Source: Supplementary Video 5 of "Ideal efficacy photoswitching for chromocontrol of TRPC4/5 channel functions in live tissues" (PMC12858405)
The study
The authors make light-switchable small-molecule ligands for the ion channels TRPC4 and TRPC5 and test them in cells, brain slices and gut. One ligand, AzPico, is switched by UV light to mostly its Z form and by blue light to mostly its E form.

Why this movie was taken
It is a whole-tissue test. Fresh 8–12 mm segments of mouse small intestine lie in wells of a multiwell plate. Atropine (300 nM), a muscarinic receptor blocker, was added to suppress spontaneous motility, and AzPico was used (10 nM is mentioned in the text) during UV and blue (447 nm) illumination. Macroscopic greyscale video, no fluorescent marker. Two wells are shown side by side, labelled B5 (left) and C3 (right), one dark tissue segment in each. The paper text does not say how the wells differ; one could be a control. Between them are a black scale bar (length not given) and, in the later frame supplied, a min:s clock (30:38 min in the last frame) and the light wavelength. The first frame has neither clock nor wavelength. Playback speed and frame interval are not stated.

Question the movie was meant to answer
Does the movement or shape of each segment change with the illumination wavelength, and do the two wells differ?

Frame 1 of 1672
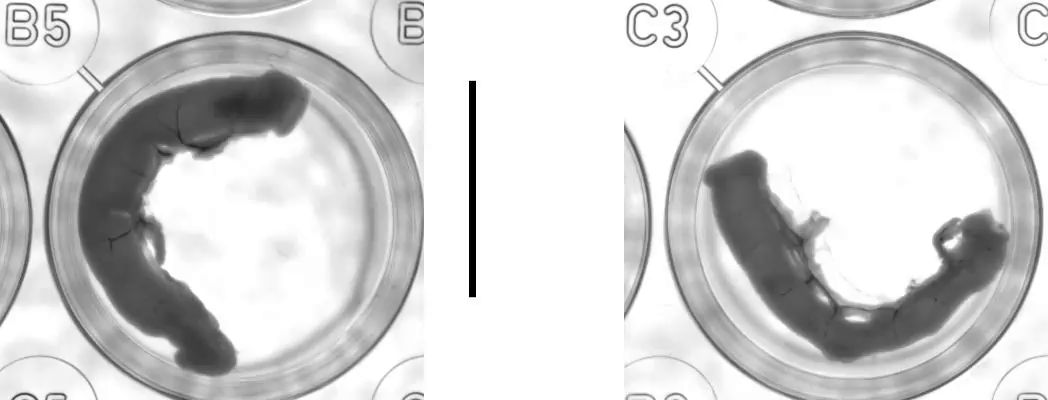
Each segment is a piece of small intestine: a tube of mucosa wrapped in circular and longitudinal smooth muscle, with enteric neurons and interstitial cells of Cajal (ICCs) in the wall. In intact gut, ICCs generate slow waves that pace the muscle, while motor neurons set how strongly it contracts. Acetylcholine acts on muscarinic M2 and M3 receptors, and other work shows that M2 signalling opens TRPC4 in mouse intestinal muscle. The inward cation current depolarises the cell, L-type calcium channels open, and the muscle shortens. Atropine blocks those receptors, so AzPico can test whether controlling the channel itself, downstream of them, is enough to change motility. Light should shift its Z/E balance within the tissue.

Both tubes lie bent toward their mesenteric side, where dark branching vessels and torn mesentery remain along the inner curve. The B5 segment is broad through its middle and narrower, with a notched outline, toward its lower end; the C3 segment thins toward its right end. These narrowings could be local muscle tone, uneven filling or cutting damage, and one frame cannot separate them. With no motion yet to judge and no wavelength shown, this is only a starting shape, not proof that the muscle is quiet.

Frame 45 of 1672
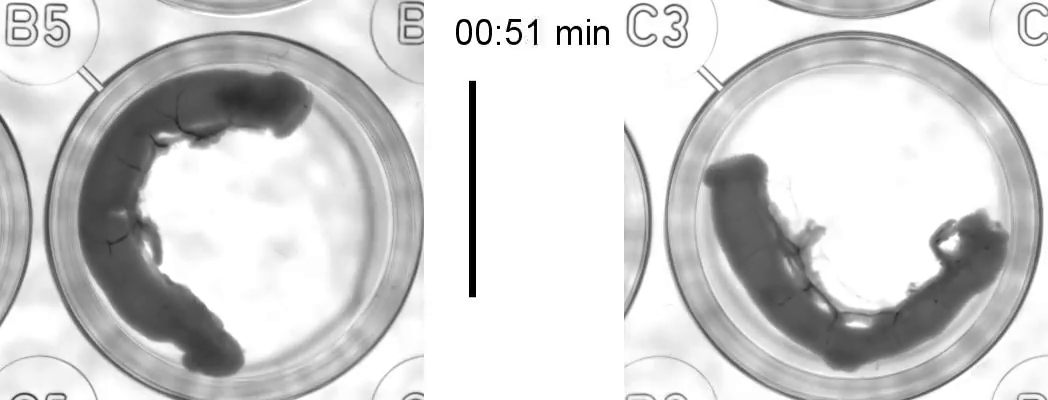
Both segments are mostly quiet, settling slowly rather than contracting. In B5 the two cut ends creep outward, the lower one gradually across the 51 s and the upper one mainly in the first 17 s, and the tube lengthens by about 5% along its midline, while a gap opens between the gut wall and its mesentery near the upper vessels and stays open. C3 lengthens less, by about 3%, and its bend sags slightly outward. Neither tube shows a clear ring of constriction travelling along it, nor marked shortening.

This slow, one-way lengthening or unbending fits longitudinal muscle losing tone, possibly as atropine removes muscarinic drive, but passive settling after handling would look similar. The clock gives about 1.15 s per frame. Slow waves in the mouse small intestine cycle roughly every 1.2–1.5 s (PMC4740389), so the movie itself cannot resolve twitches at that rhythm. No wavelength is shown, so this is probably the baseline before illumination, and the drift cannot be credited to AzPico switching.

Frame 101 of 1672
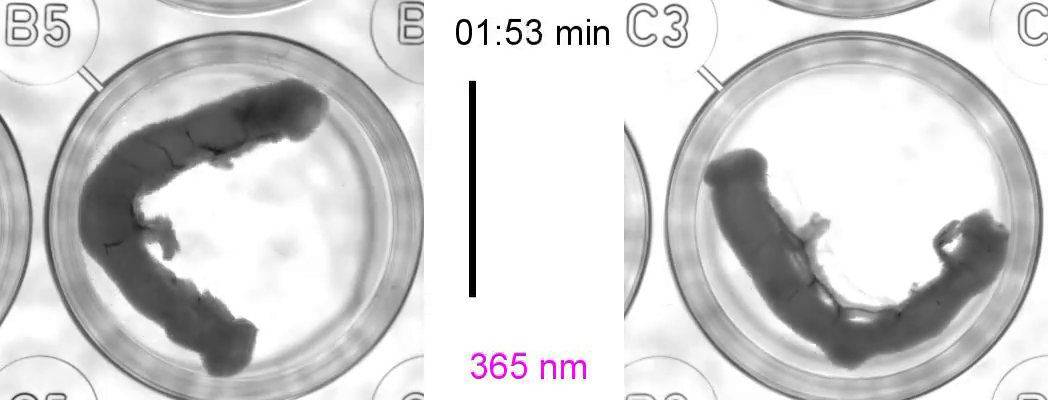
The B5 intestine contracts soon after the UV light comes on. It lay nearly still from 0:51, so its earlier settling had ended. The 365 nm label appears between 1:40 and 1:43, with B5 still unmoved at 1:46; it starts to move by 1:50, and by 1:53 its even curve has become a sharp V, about 6% shorter along the midline. The upper arm narrows, straightens and pulls off the well wall, and the gaps along its mesenteric edge close. The narrowing fits circular muscle tightening; the folding suggests longitudinal muscle also pulled, probably unevenly against the mesentery.

Because atropine blocks muscarinic receptors, the likely trigger is Z-AzPico opening TRPC4 in the muscle, depolarising it enough to bring in calcium through L-type channels. The delay of about 7 s leaves time for photoswitching and spread of excitation. C3 is not silent before UV: it twitches at about 1:05, 1:22 and 1:40, slimming slightly each time, so atropine has not abolished its spontaneous activity. By 1:53 its left arm has slimmed a little more and a mesenteric gap narrows, less than in B5. With spontaneous twitches in one segment, a chance contraction in the other remains possible.

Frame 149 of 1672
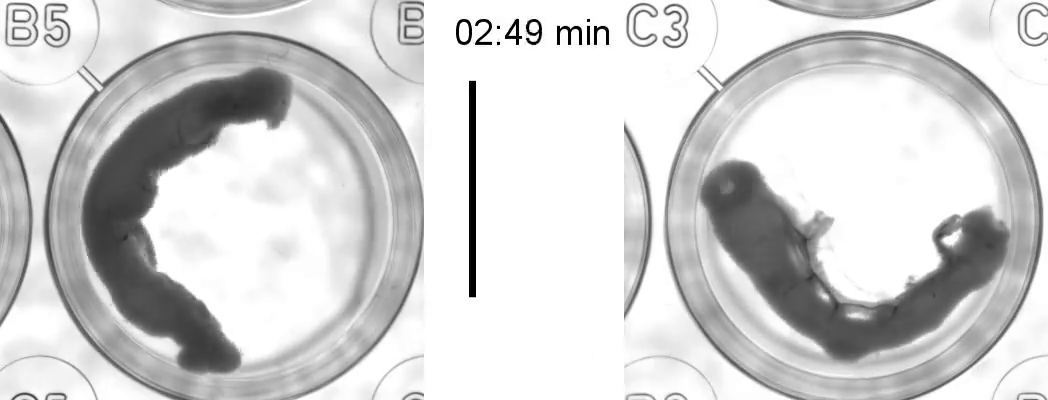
Both segments keep contracting and relaxing, and the activity outlasts the UV light, whose label disappears by 2:18. In B5, the sharp V opens into a smoother arc and the upper cut end draws back, mostly by 2:04. The tube shortens by up to 15% and rolls, hiding and re-exposing its vessels. Dents along its mesenteric side shift, and its mean width repeatedly drops by as much as 17% and recovers. This looks like phasic circular and longitudinal contraction, not one sustained spasm; after UV the bouts recur roughly every 10 s. Azobenzenes often stay Z in the dark, so Z-AzPico probably keeps TRPC4 active, holding muscle nearer the threshold where slow waves trigger calcium entry.

C3 responds as well, so my earlier contrast fades. By 1:57 its left arm has shortened and thickened, with the whole tube about 7% shorter; at 2:07 and 2:14 the arm is slim and necked near the cut end, as ring-like circular contraction would make it, and by 2:49 it turns that end to show the lumen. C3 may have received AzPico too, or UV may act directly on the tissue; its twitches before UV were far smaller than this.

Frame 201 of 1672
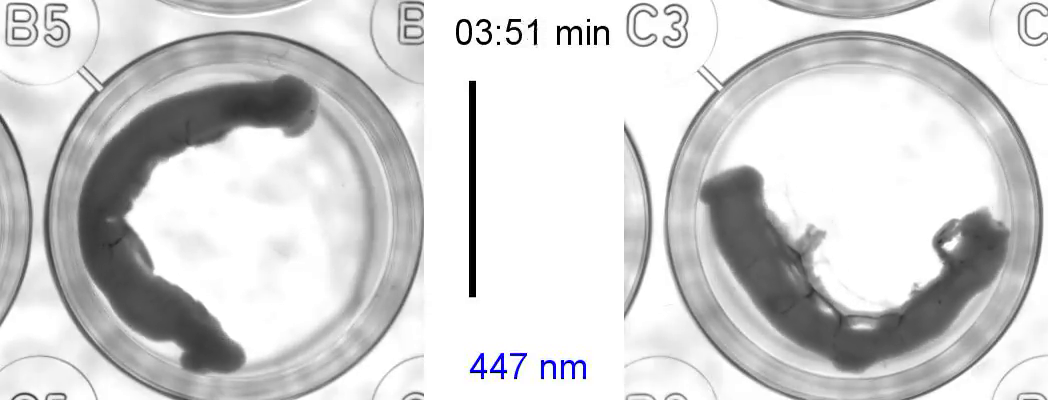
The B5 muscle keeps contracting in bouts and relaxing, so its activity does not stop at once when blue light comes on. Before blue, its upper arm is repeatedly drawn into a V and released between 2:52 and 3:23. The 447 nm label is on by 3:26, yet the arm is again drawn in at 3:30 and 3:40, relaxing only from about 3:47. By 3:51 the arc is smoother and the tube about 5% longer than just before blue, which fits falling longitudinal tone. However, one relaxation may be just a phase of the cycle.

C3's left cut end alternately shows and hides its lumen until 3:09. Under blue, at 3:37, its left arm shortens and curls sharply, one of its strongest contractions so far, and it is extended again by 3:40–3:47. Both wells therefore still reach threshold during the first 10–20 s of blue. Blue light should shift AzPico toward E, probably reducing the TRPC4 current and leaving slow waves less able to trigger contraction. Blue light can also partly relax mouse colon directly, at least with added retinal (PMC8716924). My notes assume Z is the activating form, which the background does not state. Lasting quiet after blue would support it.

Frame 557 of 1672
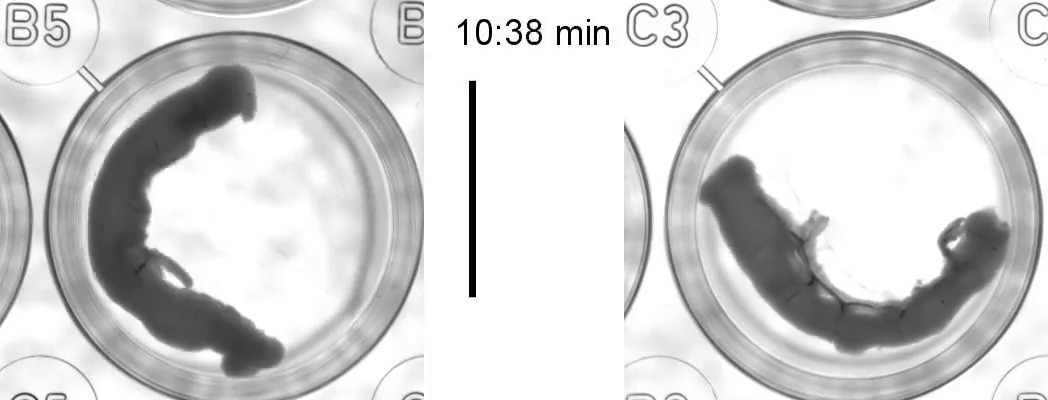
The segments pass through a quiet spell after blue and two more UV responses, but B5 also contracts in the dark. After blue ends at about 4:00, B5 lengthens smoothly and lies still until 5:10, as expected if E-AzPico leaves TRPC4 largely closed. At 5:13, with no light on, it suddenly folds and shortens by 8%, then recovers within seconds while C3 barely moves. It contracts again, weakly and repeatedly, in the dark from about 8:37 to 9:14, again without C3. B5 can therefore reach threshold without UV, probably through spontaneous, atropine-resistant activity, so post-blue calm is not absolute.

The UV responses are larger, longer and shared. With 365 nm on from 5:34, both segments move by 5:41; B5 then shortens by about 21% and C3 by about 7%. Bouts in both continue in the dark until 447 nm appears at 7:28, and both are nearly still by 7:42. With 365 nm on again from 9:22, B5 slims by 9:36 and is about 23% shorter by 9:53, while C3 loses 10% by the time UV ends. Both are still changing shape at 10:38.

This timing in two wells makes chance unlikely and strengthens the idea that the Z form activates, but C3 either received ligand too or shows a direct UV effect; it cannot serve as proof that light alone is inert.

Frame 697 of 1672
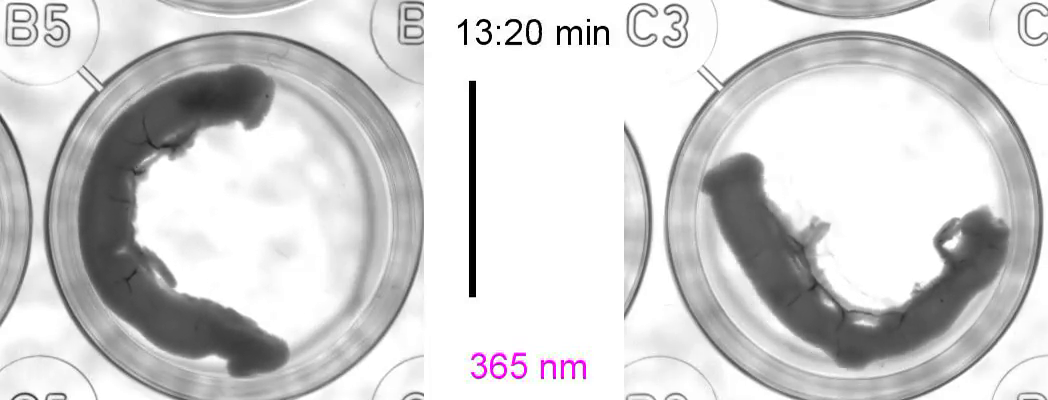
The B5 muscle makes a few more contractions, then relaxes under blue light and stays quiet after the light goes off. It draws in strongly at 10:58, in the dark, and again at 11:19, about 14 s into 447 nm; C3's left arm shortens at that same moment. Both then let go: by 11:33 B5 has eased into a smooth arc, its upper end has reached outward, and the mesenteric gaps and vessels are exposed again. It lengthens slowly and otherwise barely moves until 13:13, although the blue label has gone by 11:43.

This is the third settling around blue exposure, and this time no spontaneous contraction breaks the dark calm. It fits AzPico returning mostly to E, probably letting TRPC4 close so the muscle repolarises and L-type calcium entry falls. The E form is usually stable in the dark, which would explain the lasting calm. The shared contraction at 11:19 shows that blue needs more than a few seconds to act, or that blue onset itself briefly excites the tissue.

At 13:20, about 7 s into 365 nm, B5 has not yet responded, while C3's left arm is slimmer and its bend sharper, probably early circular tightening. B5's stillness fits its earlier lag of 7–10 s.

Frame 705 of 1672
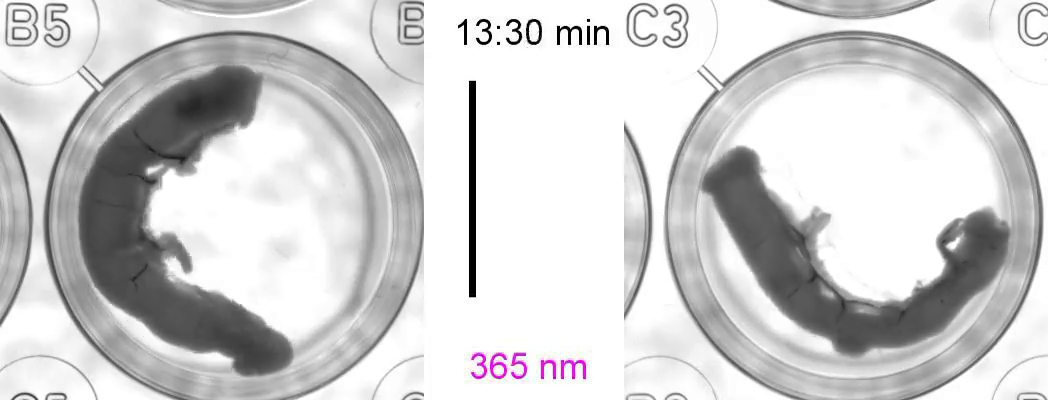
The B5 muscle responds to UV for a fourth time, about 10 s after the light came on. Still at rest at 13:20, within 3 s the tube shortens by about 7%, draws in its upper end, lifts its lower arm off the well wall and necks just behind the flared lower cut end, as circular muscle tightening there would do. The wall also rolls, bringing vessels into view and swinging a mesenteric flap outward. The lower arm is most lifted at 13:27; by 13:30 it sinks back and the neck widens, while the upper arm stays drawn in and the tube as a whole stays short.

Local relaxation with UV still on suggests that Z-AzPico does not lock the muscle in spasm. More likely, TRPC4 current raises excitability, so slow waves or action potentials drive separate, locally timed calcium entries.

C3 keeps the slimmer left arm it showed at 13:20, about 5% narrower than at rest, and by 13:30 is also starting to shorten. Circular muscle there probably tightened first, with longitudinal muscle joining in more slowly than in B5.

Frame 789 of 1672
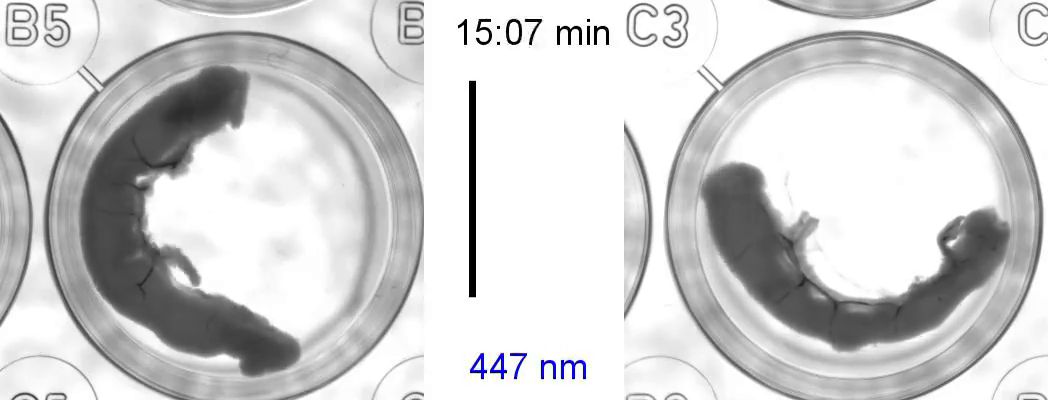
The B5 muscle goes through another strong contraction under UV, then relaxes only in part before blue light appears. At 13:44 its middle has slimmed and pulled off the well wall. After the 365 nm label goes, at about 13:47, the tube is shortest, about 21% below its resting length at 13:51, and at 14:01 it is thicker with its upper mesenteric gap closed, so longitudinal shortening probably now dominates over circular tightening. It lengthens again through small bouts, which continue until about 14:42 and only then fade.

Blue, on from 15:07, therefore cannot have caused this relaxation, but the tube is still about 6% short when blue arrives, so some tone persists. That fits Z-AzPico keeping a weaker drive in the dark, with channel desensitisation, thermal loss of Z or fatigue as possible reasons for the decline.

C3's left arm, slim and necked behind its cut end at 13:44, shortens and thickens in bouts, as at 13:54 and 14:19, with the tube about 8% shorter than at rest. Its bouts continue up to blue, so C3 is contracting over the same period as B5, with a smaller change in length.

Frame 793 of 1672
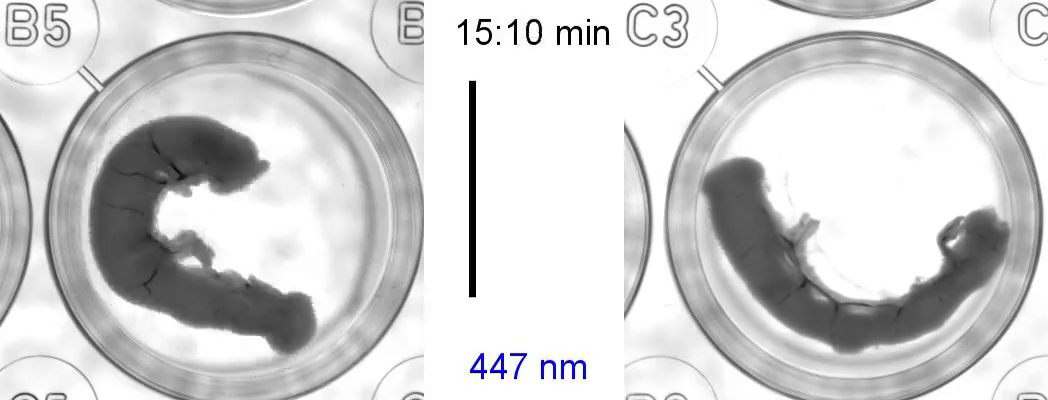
The B5 muscle contracts strongly again just after blue light comes on, ending about 20 s of near-calm. Within 3 s the tube shortens by about 12%: its upper arm folds toward the lower one, the mesenteric gaps narrow or close, and the lower arm lifts off the well wall and narrows behind its flared cut end. Longitudinal muscle probably shortened along the tube while circular muscle tightened near the lower end.

The preceding calm therefore looks more like a pause between bouts than lasting loss of activity, and blue light does not silence the muscle at once, as at 3:30 and 11:19. Enough Z-AzPico may remain early in the exposure to keep TRPC4 partly open, so that one slow wave or action-potential burst can still trigger calcium entry. An atropine-resistant spontaneous contraction is also possible. So is a brief direct response to blue light, since this contraction followed its onset so closely.

C3's left arm only slims slightly and eases off the wall, so this contraction is largely confined to B5. Whether B5 now relaxes and stays quiet under blue is the useful test.

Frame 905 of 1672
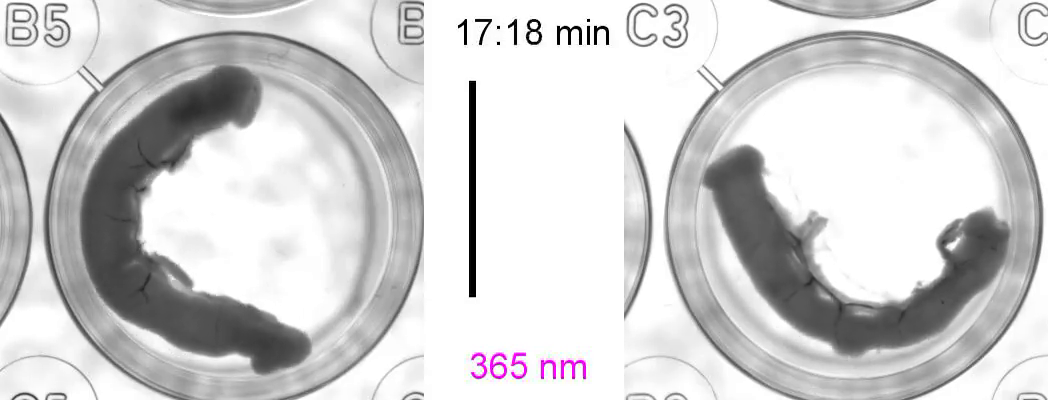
The B5 muscle relaxes under blue light and stays quiet until UV returns, so it passes the test I set. By 15:31 the strong contraction has gone: the upper arm has swung back out, the lower arm rests near the well wall, and the mesenteric gaps are open. The tube then keeps almost exactly this shape through 16:57, although the 447 nm label has gone by 15:52. Brief twitches between these views could be missed, but this calm clearly outlasts the pause before blue. That again fits E-AzPico leaving TRPC4 mostly closed, with the contraction early in blue perhaps driven by remaining Z-AzPico.

At 17:18, with 365 nm on, B5 is contracting again: its upper arm slims and straightens, its upper mesenteric gap closes, and its cut end flares, probably as circular muscle tightens behind it.

C3 also lay still, and now its left arm slims behind a flared end. This shared timing again means C3 cannot be treated as an unresponsive control.

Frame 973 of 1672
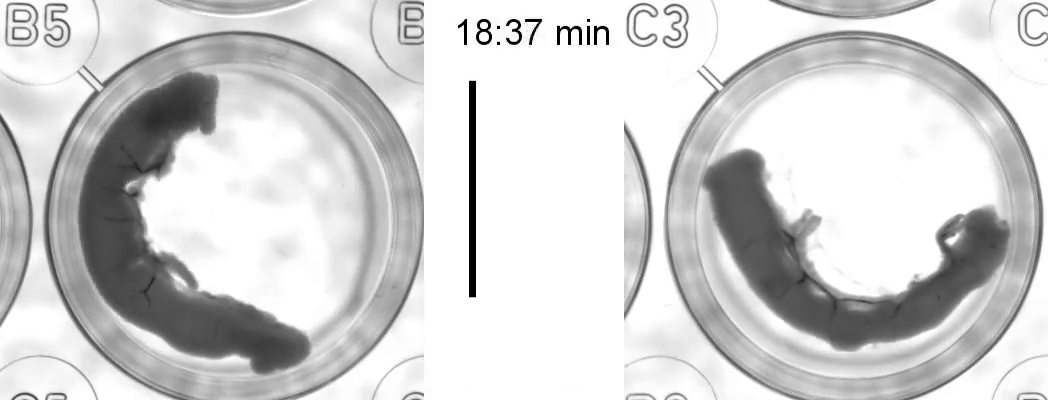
The B5 muscle carries its contraction past the end of UV, then relaxes partly without any visible blue light. At 17:32 its middle has slimmed and lifted off the well wall, probably as circular muscle tightens. UV ends by 17:39, and the tube is shortest just after, about 20% below rest at 17:42, and thicker, which suggests longitudinal muscle is now pulling harder. Bouts continue, with a folded V and the mesenteric flap swung outward near 18:00. By 18:24 the tube is unfolding, and at 18:37 it is a smooth arc against the wall with its upper mesenteric gap open.

This repeats the sequence after the previous UV exposure, so partial relaxation in the dark is not a one-off. The tube is still about 10% short at 18:37 and making small movements, with its upper end drawn in, so longitudinal tone remains. Z-AzPico probably persists in the dark and sustains it, while channel desensitisation, calcium-store depletion or fatigue reduces the response.

C3 makes its strongest contraction so far: at 17:35, late in UV, its left arm shortens and thickens until the tube is about 12% shorter. It repeats this more weakly in the dark, then lengthens. C3 thus responds to UV with clear longitudinal shortening.

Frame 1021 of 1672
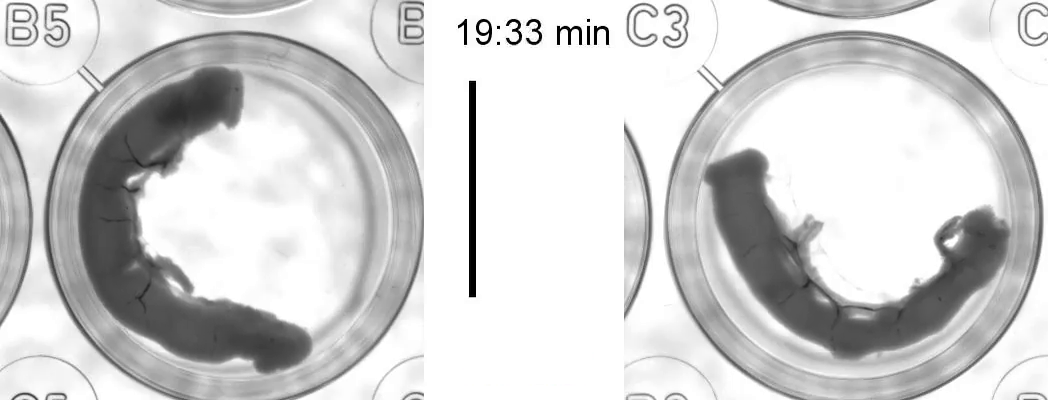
The B5 muscle is still contracting weakly after its partial relaxation in the dark, then becomes still during blue light. At 18:48, before any blue label, the upper arm straightens and pulls off the well wall. It eases back by 18:55, with the cut end reaching farther out, and pulls in again at 18:58–19:01 with 447 nm just on. The lower arm stays almost still, so probably only a short stretch of muscle reaches threshold. Some Z-AzPico is probably still keeping TRPC4 partly open.

By 19:15 the arm has relaxed, its end extended and more vessels exposed, and it holds that shape through 19:33, after the blue label has gone. The residual shortening is released mainly here: the tube barely lengthened over the last half-minute of dark, then gained about 5% during the blue exposure. This fits a shift to E-AzPico. A contraction early in blue has now recurred, so a brief direct light effect remains possible, but the one at 18:48 did not need blue.

C3 also lengthens slightly under blue, by about 3%, its mesenteric gap widening at the bend and its left end flaring, without strong bouts.

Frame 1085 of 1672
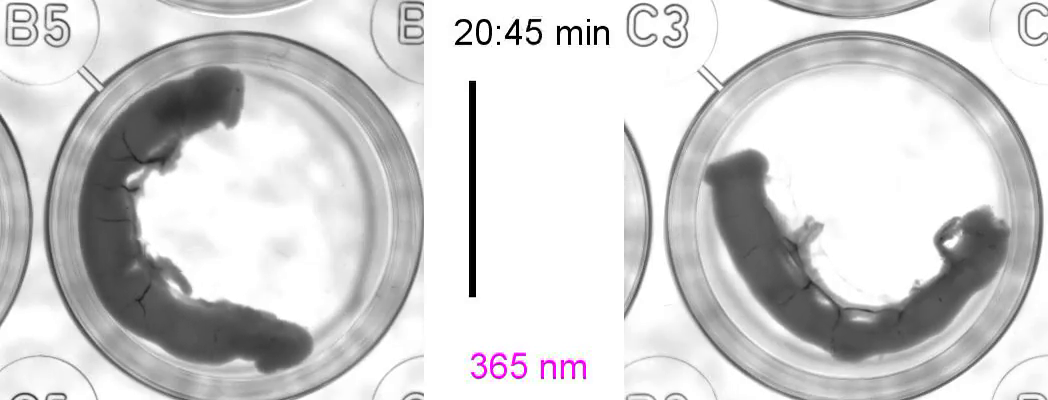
The B5 muscle stays relaxed for more than a minute after blue light ends: its arc, extended upper end and open mesenteric gaps hold from 19:33 through 20:35 with no illumination. This is another calm after blue that persists in the dark. It contrasts with the relaxation at 18:37, which was broken by a weak contraction within about 11 s, so it again looks more like lasting loss of drive than a pause between bouts. E-AzPico probably remains stable and leaves TRPC4 mostly closed, keeping the muscle too polarised for slow waves to trigger a visible contraction. Views more than 10 s apart could still miss brief twitches.

At 20:45 the 365 nm label is on, but B5 has not clearly moved. Because UV began at some point after 20:35, this fits the earlier lag of seconds while Z-AzPico builds up and excitation spreads. C3 is just as still, so the next few seconds offer a clean comparison of the two segments.

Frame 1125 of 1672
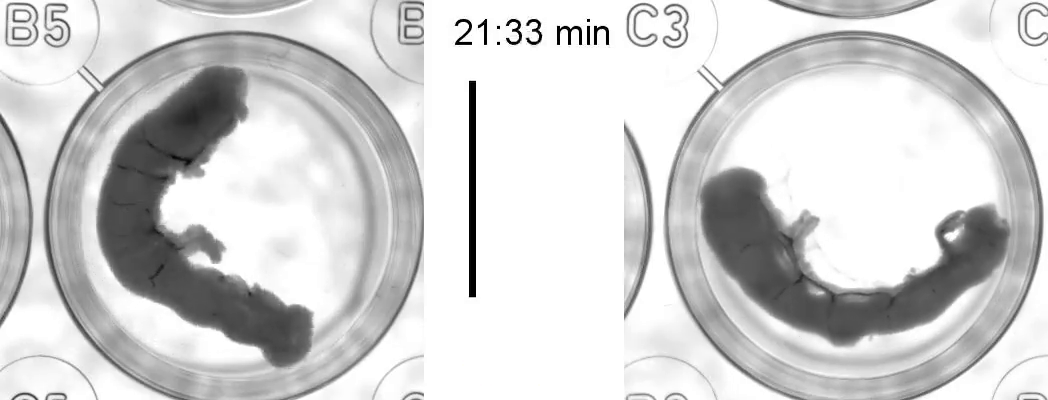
The B5 muscle responds slowly to this UV exposure and contracts most strongly after it ends. Apart from a slight shift at 20:48, it is still at rest at 20:55, at least 10 s into UV. By 21:09 the upper mesenteric gap has closed and the lower arm is starting to leave the well wall, and by 21:16, with the 365 nm label gone, the tube is slimmer and straighter, probably from circular tightening. At 21:23 the upper arm has shortened, thickened and rolled its cut end into view, as if longitudinal muscle now pulls harder, and the tube is about 18% below its resting length. By 21:33 the arc is partly reopened, with the mesenteric flap swung outward and the lower end flared.

A peak in the dark fits persisting Z-AzPico keeping TRPC4 open better than an effect needing continuous UV or its heat. Shortening took nearly half a minute to become clear, against about 10–17 s in earlier exposures; slow wave timing or fatigue may set the lag.

C3 contracts clearly again, and just as late: its left arm shortens and thickens sharply from 21:19, leaving the tube about 9% shorter at 21:33. This is similar to its response to the previous UV exposures, so an inert control is still less likely.

